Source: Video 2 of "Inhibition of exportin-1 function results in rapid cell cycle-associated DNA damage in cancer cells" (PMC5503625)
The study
The authors treat cultured human cancer cells with selinexor, a small molecule that binds exportin-1 (XPO1) and blocks nuclear export, and examine DNA damage, cell cycle stage and the fate of single cells.

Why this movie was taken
It is one of several examples from long-term tracking of HT-1080 fibrosarcoma cells in 1 µM selinexor. The cells stably express two probes: mAG-hGem(1/110) (green), which accumulates in S/G2-phase and is absent in G1-phase, and mCherry-BP1-2 (red), a 53BP1 fragment that gathers into foci at double-stranded DNA breaks. Where both signals overlap, the cell looks yellow. Single panel, live widefield fluorescence, 20X objective, one image every 10 min. The printed clock (h:min) runs from 01:40 to 25:50, apparently time after treatment. No scale bar is visible in the frames shown.

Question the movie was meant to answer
Does the tracked cell form DNA damage foci, in which cell cycle stage, and what is its fate?

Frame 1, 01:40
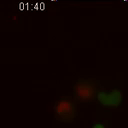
These are HT-1080 fibrosarcoma cells, whose nuclei report two things at once. mAG-hGem(1/110) is a geminin fragment that the ubiquitin ligase APC/C destroys from late mitosis through G1, so it builds up only once a cell enters S phase. mCherry-BP1-2 carries the part of 53BP1 that binds modified chromatin beside double-strand breaks; in an undamaged nucleus it is spread through the nucleoplasm, and at breaks it condenses into foci. Selinexor blocks XPO1, trapping its cargo proteins, which include p53 and other growth regulators, in the nucleus. The movie asks whether that disturbance leads to breaks, at which cell cycle stage, and whether the cell survives or divides.

At 01:40 the cells are at different stages. Two neighbouring cells have compact nuclei dominated by mCherry-BP1-2, with little mAG-hGem, which fits G1. Their closeness, similar size and faint mixed haze around each nucleus suggest sisters that have recently divided and are still clearing geminin, but no division has been seen here. The cell beside them, with a broad, indented nucleus, and another at the field edge hold mAG-hGem, placing both in S/G2. The mCherry-BP1-2 signal is uneven but shows no distinct foci, though at this resolution small ones could be missed.

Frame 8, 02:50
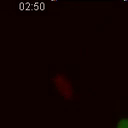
The two small cells now look like newly divided sisters settling into early G1, which strengthens the earlier guess, although mitosis itself preceded the movie. Within ten minutes of 01:40 the mixed haze around them disappears and their mAG-hGem is undetectable, fitting completion of APC/C-driven geminin destruction. Their nuclei expand at the same time, one with a crescent or ring shape typical of a reforming nucleus just after telophase.

The sisters then move apart. One leaves the field by 02:50, while the other's nucleus lengthens from round to a narrow oval, probably because the cell is respreading and polarising to migrate. Its mCherry-BP1-2 dims slightly, plausibly as the nucleus flattens and spreads the same probe more thinly; a focus shift could add to this.

The remaining cell shows diffuse mCherry-BP1-2 without a clear focus. Its departing sister carries a tiny bright point on the outer rim of its nucleus from 02:10 to 02:30, while a blurred body drifts over it at 02:30. Twenty minutes at the same rim makes this a possible early focus, though it is close to the detection limit. The neighbouring S/G2 cells have also left, and an mAG-hGem-positive nucleus appears at the field corner.

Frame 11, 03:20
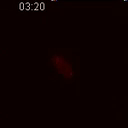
The tracked cell is probably gathering mCherry-BP1-2 at its first DNA breaks while still in G1, since its nucleus shows no detectable mAG-hGem. A faint point appears near one end of the nucleus at 03:00 and a sharper one at the opposite edge at 03:10. At 03:20 the edge point persists, while the first is a weak, less compact patch. A point that keeps its place in the nucleus as the cell drifts is more likely a real focus than noise, though both remain close to the detection limit.

In other cells, mitotic kinases keep 53BP1 off broken chromatin, and it binds again in G1, often over lesions carried through from incomplete replication in the previous S phase. Foci emerging this soon after an apparent division fit that inheritance, but new breaks are possible, and without untreated cells here selinexor cannot be credited. The mAG-hGem-positive neighbour has left the field.

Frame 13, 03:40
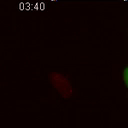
The tracked cell is holding 53BP1 at one probable break site while it remains in G1. The mCherry-BP1-2 point at the nuclear edge has now kept its place for 30 minutes, from 03:10 to 03:40, even as the nucleus shifted and turned, so a real focus is now more likely than noise. The weaker spot near the other end is still faintly visible at 03:30 but merges into the nucleoplasm by 03:40; its probe may have dispersed, or it may never have been a true focus.

Persistence does not yet reveal the lesion's origin: in other cells, slowly repaired breaks and inherited replication lesions can both hold 53BP1 for hours. The nucleus also looks somewhat broader and smoother, consistent with continued early G1 expansion and spreading, though the sharper image may exaggerate this.

An mAG-hGem-positive S/G2 cell enters at the field edge, showing that the reporter is readily detected here and supporting the G1 call for the tracked cell.

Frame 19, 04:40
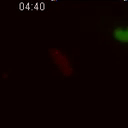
The tracked cell appears to be losing 53BP1 from one break site while a second becomes visible, still in G1 with no detectable mAG-hGem. The edge focus of mCherry-BP1-2 stays distinct through 04:10, about an hour after it appeared, then weakens at 04:20 and 04:30 and is gone by 04:40. That would fit a break being repaired, with 53BP1 released as the surrounding chromatin marks are removed, but in widefield a focus can also drop out of the focal plane.

At 04:40 a sharper point sits near the opposite end of the nucleus, close to where the weak spot faded at 03:40. It could be the same lesion gathering probe again, which would make that earlier spot more credible, or a new break; one frame cannot decide.

The nucleus narrows and lengthens, consistent with an elongated, polarised cell. How far the cell travels cannot be read here, because the view appears to be kept on it. It shows no sign of dying.

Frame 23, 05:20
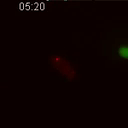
The tracked cell is now concentrating 53BP1 at one break site, and this is its clearest damage focus so far. The mCherry-BP1-2 point seen at 04:40 keeps its place near the same end of the nucleus in every frame to 05:20 and becomes brighter and more compact, while the surrounding nucleoplasm does not brighten. That fits continued recruitment as break signalling modifies more of the flanking chromatin, and makes noise unlikely, although sharper focus could add some contrast. Whether this is a new break or the site that was faint at 03:40 remains open.

Near the opposite end, a much weaker point shows at 05:10 and 05:20. It may be the earlier edge focus returning, so my suggestion that that break was repaired is now less secure.

The cell still has no detectable mAG-hGem, placing this damage in G1, and its nucleus remains intact.

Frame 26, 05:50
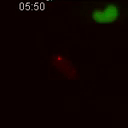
The tracked cell is still adding 53BP1 to its main break site while it stays in G1, so the lesion is not being resolved quickly. The mCherry-BP1-2 focus holds its place near the same end of the nucleus in every frame, now about 70 minutes after it sharpened at 04:40, and its contrast has risen about fourfold over that time while the nucleoplasm has not brightened. Growth over many frames points to continued recruitment more than to a change of focus. The site already outlasts the roughly hour-long edge focus seen earlier, and suggests a break that is slow to repair or a protected, inherited replication lesion; persistence alone cannot separate them. The weak point near the opposite end stays marginal and is almost lost by 05:50, so a second lesion remains unproven.

The nucleus stays elongated and intact, while an S/G2 neighbour with an indented, mAG-hGem-filled nucleus moves relative to it by about a nuclear length within 20 minutes. At least one of the two cells is therefore motile, but with the view kept on the tracked cell, which one moves cannot be told.

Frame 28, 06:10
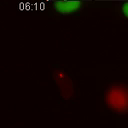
The tracked cell keeps its break site fixed within the nucleus as the nucleus turns, which confirms the focus as part of the nucleus. The mCherry-BP1-2 focus, now about 90 minutes past its sharpening at 04:40, stays at the same fraction of the nuclear length while the long axis rotates by roughly 20 degrees between 05:50 and 06:10. The nucleus also sits displaced in the view by 06:10, but because the view appears to be kept on this cell, that shift does not measure migration. The weak point at the other end is not distinct, so only one site is secure. The cell still lacks detectable mAG-hGem and remains in G1.

A neighbour entering the field between 06:00 and 06:10 has a round, strong and diffuse mCherry-BP1-2 signal without visible mAG-hGem. It is probably a rounded cell sitting above the focal plane, perhaps just after division or loosening its attachment; its blur would hide foci, so it says nothing about damage. The S/G2 neighbour moves on along the field edge.

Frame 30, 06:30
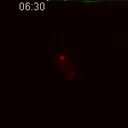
The tracked cell still holds 53BP1 at its main break site, now about 110 minutes after the focus sharpened, so this lesion remains unresolved in G1. The mCherry-BP1-2 focus stays near the same end of the nucleus while the nucleus deforms around it, becoming straight and blunt, then bent with a narrower far half by 06:30. Its slight dimming and broadening could be focus, so it is not evidence of repair. A faint patch at the far end is visible at 06:30, too weak to call a second break. The bending probably reflects cytoskeletal forces on a pliable nucleus.

Between 06:20 and 06:30 the nucleus returns to the middle of the view and the mAG-hGem-positive neighbours shift the same way, nearly leaving the field. That shared shift fits the view being re-centred on the tracked cell, so it gives no evidence that the cell changed direction.

The rounded neighbour moves relative to the tracked nucleus by 06:20 and is gone by 06:30, which favours loose attachment.

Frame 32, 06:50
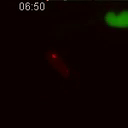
The tracked cell is still in G1 and may again be gathering 53BP1 at a second site, while its main break stays marked about 130 minutes after that focus sharpened. The main mCherry-BP1-2 focus keeps its place in every frame. At the far end of the nucleus, the weak patch from 06:30 persists faintly along the same edge at 06:40 and becomes a small, compact point by 06:50. This makes a second lesion more credible than I allowed at 06:30, but it needs to persist. It could be the earlier weak site returning to focus or regaining probe, or a new break.

The nucleus straightens from its bent shape, so that deformation was reversible and not a sign of dying. An mAG-hGem-filled S/G2 cell with an indented nucleus, perhaps the earlier neighbour, migrates back into the field. From 06:30 to 06:40 the two nuclei move in opposite directions, so here at least one cell is truly moving, not merely carried by the stage.

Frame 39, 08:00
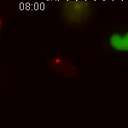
The tracked cell keeps 53BP1 at its main break site, now about 200 minutes after the focus sharpened, while it remains in G1 without detectable mAG-hGem. The mCherry-BP1-2 focus stays near the same end in every frame and is at least as compact and bright at 08:00, so there is no sign of repair. The lesion is probably slow to repair or being held in a protected 53BP1 compartment. The far-end point fades after about 07:10 and is not distinct by 08:00, so it did not persist enough to secure a second lesion. The nucleus broadens, probably as the cell spreads, and stays intact.

The S/G2 neighbour keeps its mAG-hGem and shows no division. Another cell, passing at the edge, has far stronger, apparently diffuse mCherry-BP1-2, so probe level varies between cells and overall brightness does not measure damage. At 08:00 a blurred, round cell carrying both probes appears; it could be mitotic or loosely attached, and its stage cannot be settled.

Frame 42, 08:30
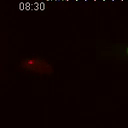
The tracked cell still has its main break marked by 53BP1, about 230 minutes after the focus sharpened at 04:40. The compact mCherry-BP1-2 focus stays near the same end of the nucleus in every frame, and no second focus is distinct. It is dimmer after 08:00, by roughly a quarter at most, which could be a focus change or the first release of probe. The nucleus sits well to one side of the view at 08:20 and 08:30; the cell has probably moved faster than the view was re-centred, but that gives no reliable distance.

mAG-hGem is still barely detectable, though a very faint mixed signal in the nucleus at 08:30 is above the level of the earlier G1 frames and could be its first accumulation near S-phase entry. It is too close to background to call from one frame, so G1 remains the safer reading until it strengthens.

The blurred, round cell is gone within ten minutes, which favours a loosely attached cell over mitosis. The S/G2 neighbour also leaves, and an mAG-hGem-positive edge reappears at 08:30; that loss reflects movement out of the field, not geminin destruction.

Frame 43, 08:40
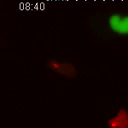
The tracked cell is probably beginning to accumulate geminin, while its main break stays marked about 240 minutes after the focus sharpened. The very faint mixed signal in its nucleus is stronger than at 08:30 and several times the early G1 level, although far below the S/G2 neighbour's mAG-hGem. That fits APC/C losing its hold at the end of G1, but one further frame does not yet secure S-phase entry.

The focus-bearing end of the nucleus narrows while the other end stays broad, probably because cytoskeletal tension squeezes a pliable nucleus. The mCherry-BP1-2 focus keeps its place through this deformation. The nucleus is back near the middle of the view as the S/G2 neighbour re-enters from the opposite side, so the two cells approach each other; with the view kept on the tracked cell, this does not show that it reversed direction.

A strongly mCherry-BP1-2-positive cell without visible mAG-hGem enters with an irregular nucleus and a bright compact spot. It is probably a second G1 cell with a 53BP1 focus, though a single, partial view cannot exclude a nuclear fold.

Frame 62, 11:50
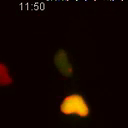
The tracked cell moves from G1 into S phase with its main break still marked. mAG-hGem climbs steadily through the nucleus, suggestive by 09:40 and clear by 10:50, so APC/C has stopped destroying geminin and the lesion did not enforce a lasting G1 arrest.

The main mCherry-BP1-2 focus weakens from about 09:00 as mAG-hGem rises, is still compact at 10:50, over six hours after it sharpened, then blurs by 11:20 and is barely distinct at 11:50. A second focus shows faintly at the opposite end at 09:50, is distinct by 10:00 and stays sharp while the first fades, so defocus of the whole nucleus does not explain the loss. In other cells, 53BP1 bodies inherited into G1 disappear during replication, mostly in early S (PMC5751214), which fits. The second site is either a replication-associated break or the earlier weak site returning, since it lies near the same end.

An mAG-hGem-positive neighbour is round from 10:10 to 10:40, and by 10:50 two equal, dimmer bodies take its place and fade further by 11:00. It has probably divided and is destroying geminin, so division is possible here under selinexor. The strongly mCherry-BP1-2-positive neighbour keeps its spot, so a focus is likelier than a fold.

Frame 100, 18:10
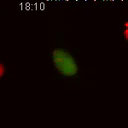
The tracked cell progresses through S/G2 while one end of its nucleus keeps regathering 53BP1. Diffuse mAG-hGem changes little to 13:20, about doubles by 16:30, then levels off to 18:10, so APC/C remains inactive and the cell has not passed through a division, which would have cleared the reporter. The reporter cannot separate S from G2.

The main G1 focus is gone after about 12:40, which still fits dissolution of G1 bodies during S phase. The second mCherry-BP1-2 focus almost fades by 13:00, but from 13:10 a focus or small cluster strengthens in the same part of the nucleus and persists, varying in brightness, in nearly every frame to 18:10. A weaker central spot joins it at 14:20 and 14:30, and a second patch at the very tip becomes distinct from 16:30. These are probably the same region with unfinished repair, with replication stress as a plausible source, though a changing cluster cannot be resolved into single lesions.

Between 17:40 and 18:10 the nucleus rotates by roughly 150 degrees and carries both patches round with it, so they are the same sites seen from a new direction.

The nucleus stays intact. Round, blurred mCherry-BP1-2-positive cells pass near by, one almost touching the tracked cell at 15:20; they may be rounded or loosely attached, and their fate is unclear.

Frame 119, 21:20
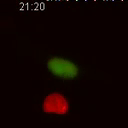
The tracked cell remains in S/G2, about ten and a half hours after mAG-hGem became clear, and shows no rounding or division. The reporter rises a little further to about 20:00 and then holds, diffuse and high, so APC/C is still inactive. A cell late in S or in G2 is plausible, but a G2 delay cannot be told from slow replication.

Its two weak mCherry-BP1-2 patches keep their places near one end, with another patch along the edge from 19:00 to 19:40. The edge patch is gone by 19:50, the others fade by 20:20, and none is distinct at 21:20. The mCherry-BP1-2 signal viewed on its own shows the same loss, so masking by mAG-hGem is not the cause, and a neighbour's focus stays sharp over the same period. The sites have probably released 53BP1, as after repair, though a local change of depth could still hide a faint focus. The nucleus turns between 20:50 and 21:20 and stays smooth and intact.

That neighbour, with strong mCherry-BP1-2 and no visible mAG-hGem, so probably in G1, moves close by. Its notched nucleus carries one compact focus at the same corner from 19:40 to 21:20, which makes a persistent 53BP1 focus there convincing.

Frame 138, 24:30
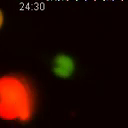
The tracked cell's nucleus contracts and reshapes after a long S/G2, which could be the start of mitosis, death or partial detachment; the outcome is not yet visible. The nucleus stays a smooth oval through 22:20, is compact by 23:00, and by 23:30 to 24:00 shows a round body with a fainter lobe beside it. At 24:30 it is compact with a notch on one side.

mAG-hGem stays strong, so APC/C has not yet destroyed it and no mitotic exit has occurred. If this is mitosis, the reporter should spread through a rounded cell once the envelope breaks down. The signal instead covers slightly less area than the earlier nucleus, so mitotic entry is unproven; the lobe could be a nuclear bulge, a fold or reporter in the cytoplasm. No fragmentation suggests apoptosis, and no mCherry-BP1-2 focus is distinct.

The notched G1 neighbour still carries its corner focus at 23:00 and 23:30. Intensely bright, blurred mCherry-BP1-2-positive bodies pass by, probably rounded or loosely attached cells, and their brightness does not measure damage.

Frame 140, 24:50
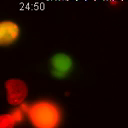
The tracked cell stays compact and still holds its mAG-hGem, so APC/C remains inactive and its fate is undecided. The notch of 24:30 gives way to a round body with a dimmer lobe by 24:40, clearer at 24:50, much like the form at 23:30 to 24:00. The nucleus is therefore reshaping back and forth rather than separating into daughters. Almost two hours of compaction, with no reporter spreading through a large rounded cell, makes a normal mitosis less likely. A stalled mitosis, a contracted cell with a bulging nucleus, or early death remain possible. Neither fragmentation nor a distinct mCherry-BP1-2 focus is visible.

The intensely bright neighbours shift by 24:50, exposing a notched nucleus with a small compact mCherry-BP1-2 point and no visible mAG-hGem, probably the earlier G1 neighbour with its focus. A cell entering at the edge carries both probes, so it is in S/G2, and its mCherry-BP1-2 patches along one side persist over two frames, suggesting foci.

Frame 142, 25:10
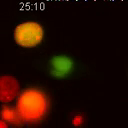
The tracked cell holds its contracted shape with its fate still undecided. mAG-hGem stays strong, so APC/C has not begun destroying geminin. The dimmer lobe keeps to the same side of the nucleus from 24:40 through 25:10, so after the changes up to 24:30 the nucleus has settled into a shape with a bulge, fold or second lobe. The main body becomes slightly less round by 25:10, but no daughters separate, no fragments form and no mCherry-BP1-2 focus is distinct. Both probes are brighter in the nucleus than before it compacted, as expected when the same contents fill a more rounded nucleus. More than two hours of compaction still argues against a normal mitosis.

The S/G2 neighbour enters fully, its nucleus intact and carrying several mCherry-BP1-2 patches, which probably mark damage in S/G2. Their arrangement shifts as the nucleus changes shape, so individual lesions cannot be followed. The G1 neighbour keeps its compact focus near the same end as it moves off. A small mCherry-BP1-2-positive body, far smaller than a nucleus, is seen at 25:00 and 25:10; it may be a fragment of a dying cell, but its source is not seen.

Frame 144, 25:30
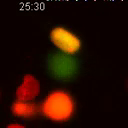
The tracked cell loses its nuclear boundary and then rounds up, through either entry into mitosis or rupture of the nucleus in a dying cell. At 25:20 mAG-hGem spreads from the nucleus into an elongated cell body with tapering ends, so release begins before the cell has rounded. By 25:30 it forms a wider, faint, nearly uniform disc with no nuclear boundary, and mCherry-BP1-2 spreads with it.

The total mAG-hGem hardly changes between 25:10 and 25:30 while its peak falls by more than a third, so the dimming is dilution through the cell and not geminin destruction or leakage out of the cell. Cells of this study that do go on to divide look much the same when they round up, so the pattern fits mitotic entry. The hours of nuclear contraction and lobing beforehand fit less well, and neither probe marks chromosomes or reports death. No daughters are visible. No mCherry-BP1-2 focus is distinct, but mitotic cells normally keep 53BP1 off breaks, so this cannot show the DNA is intact.

The S/G2 neighbour moves alongside with an elongating nucleus, keeping one mCherry-BP1-2 patch near the same end, though weaker by 25:30.

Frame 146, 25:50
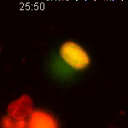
The tracked cell stays rounded without visible division when the movie ends. Its mAG-hGem remains a diffuse disc without a nuclear boundary, somewhat fainter and softer-edged by 25:50, and the S/G2 neighbour now covers part of it. A mitotic cell lifting out of focus would look like this, but so would a dying cell leaking its nuclear contents, and the overlap prevents a fair measure of how much reporter is left. The authors' legend for this video says the cell dies after reaching S/G2; these frames are compatible with that but do not themselves show fragmentation or lysis. In the study's cells that divide, the round stage lasts more than three hours, so 20 to 30 minutes of rounding is too short to show an outcome. Neither probe marks chromatin, so unseen chromosomes tell us nothing.

The S/G2 neighbour crosses over the tracked cell with an intact oval nucleus, keeping a weak mCherry-BP1-2 patch near the same end. The notched G1 neighbour is crowded by bright bodies that hide any focus.

Overall, the tracked cell carried a persistent 53BP1 focus through G1, entered S phase, and showed recurring, weaker foci in S/G2 that were lost before its nucleus contracted. Without untreated cells, this movie alone cannot attribute that to selinexor.

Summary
Two reporters follow HT-1080 cells in selinexor, which blocks XPO1-dependent nuclear export. APC/C destroys mAG-hGem in G1, and mCherry-BP1-2 condenses at double-strand breaks. At 01:40 the tracked cell and its probable sister looked newly divided, and residual mAG-hGem vanished within ten minutes. In G1 the tracked cell showed a first probable focus from 03:10 to about 04:30. A stronger focus from 04:40 stayed at one end of the nucleus for over six hours as the nucleus turned and deformed; the view is kept on this cell, so its migration cannot be measured. mAG-hGem began to rise at about 08:30 and was clear by 10:50, marking S-phase entry with the lesion still marked. That focus blurred by 11:20, while a second at the opposite end, distinct by 10:00, stayed sharp before weakening by 13:00. From 13:10 to about 20:00 foci recurred at that same end, and the nucleus carried them round when it rotated by about 150 degrees near 18:00. A neighbour rounded and probably divided at 10:50. The tracked nucleus was compact by 23:00 and developed a lobe. At 25:20 mAG-hGem spread through the cell body, which was rounded by 25:30. No daughters were visible by 25:50.

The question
The movie answers most of it. Damage foci: yes. The tracked cell formed a persistent mCherry-BP1-2 focus without detectable mAG-hGem, so in G1; 05:20 and 08:00 show it best. Weaker foci in S/G2 (13:10 to about 20:00) probably mark further or unfinished damage; by 21:20 none was distinct. Fate: the cell moved from G1 into S/G2 despite its lesion, and mAG-hGem stayed high for about 14 hours without division. From 25:20 the nuclear boundary was lost and the cell rounded. The authors' legend scores this as death; the frames fit that but could also show mitotic entry, since they end 20 minutes after the cell rounds. With one tracked cell and no untreated control, the foci cannot be attributed to selinexor.

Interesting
1. The long-lived G1 focus faded as the cell entered S phase. It may be a lesion inherited from the previous cycle and released for repair during replication, as 53BP1 bodies are in other cells (PMC5751214). I am fairly sure of the timing, because a second focus in the same nucleus stayed sharp meanwhile, and less sure of the cause. Tracking mother cells, taking z-stacks and adding a PCNA reporter would test this.

2. The nucleus was compact and lobed for about two hours before mAG-hGem spread, and the total reporter was then conserved while it diluted through the cell. Dividing cells of this study look similar when they round up, but stay round for more than three hours. This could be death in or before mitosis. A histone reporter, a lamin reporter, a caspase sensor and longer imaging would separate these.

3. mCherry-BP1-2 abundance differed greatly between cells: the tracked cell was dim in G1, while a neighbour without visible mAG-hGem was intense (21:20). Cell-to-cell expression is the likely cause, and it could bias which foci are detectable. I am confident of the difference, though focus may exaggerate it. Staining γH2AX and endogenous 53BP1 in the same cells, with and without selinexor, would test whether probe level distorts focus counts.

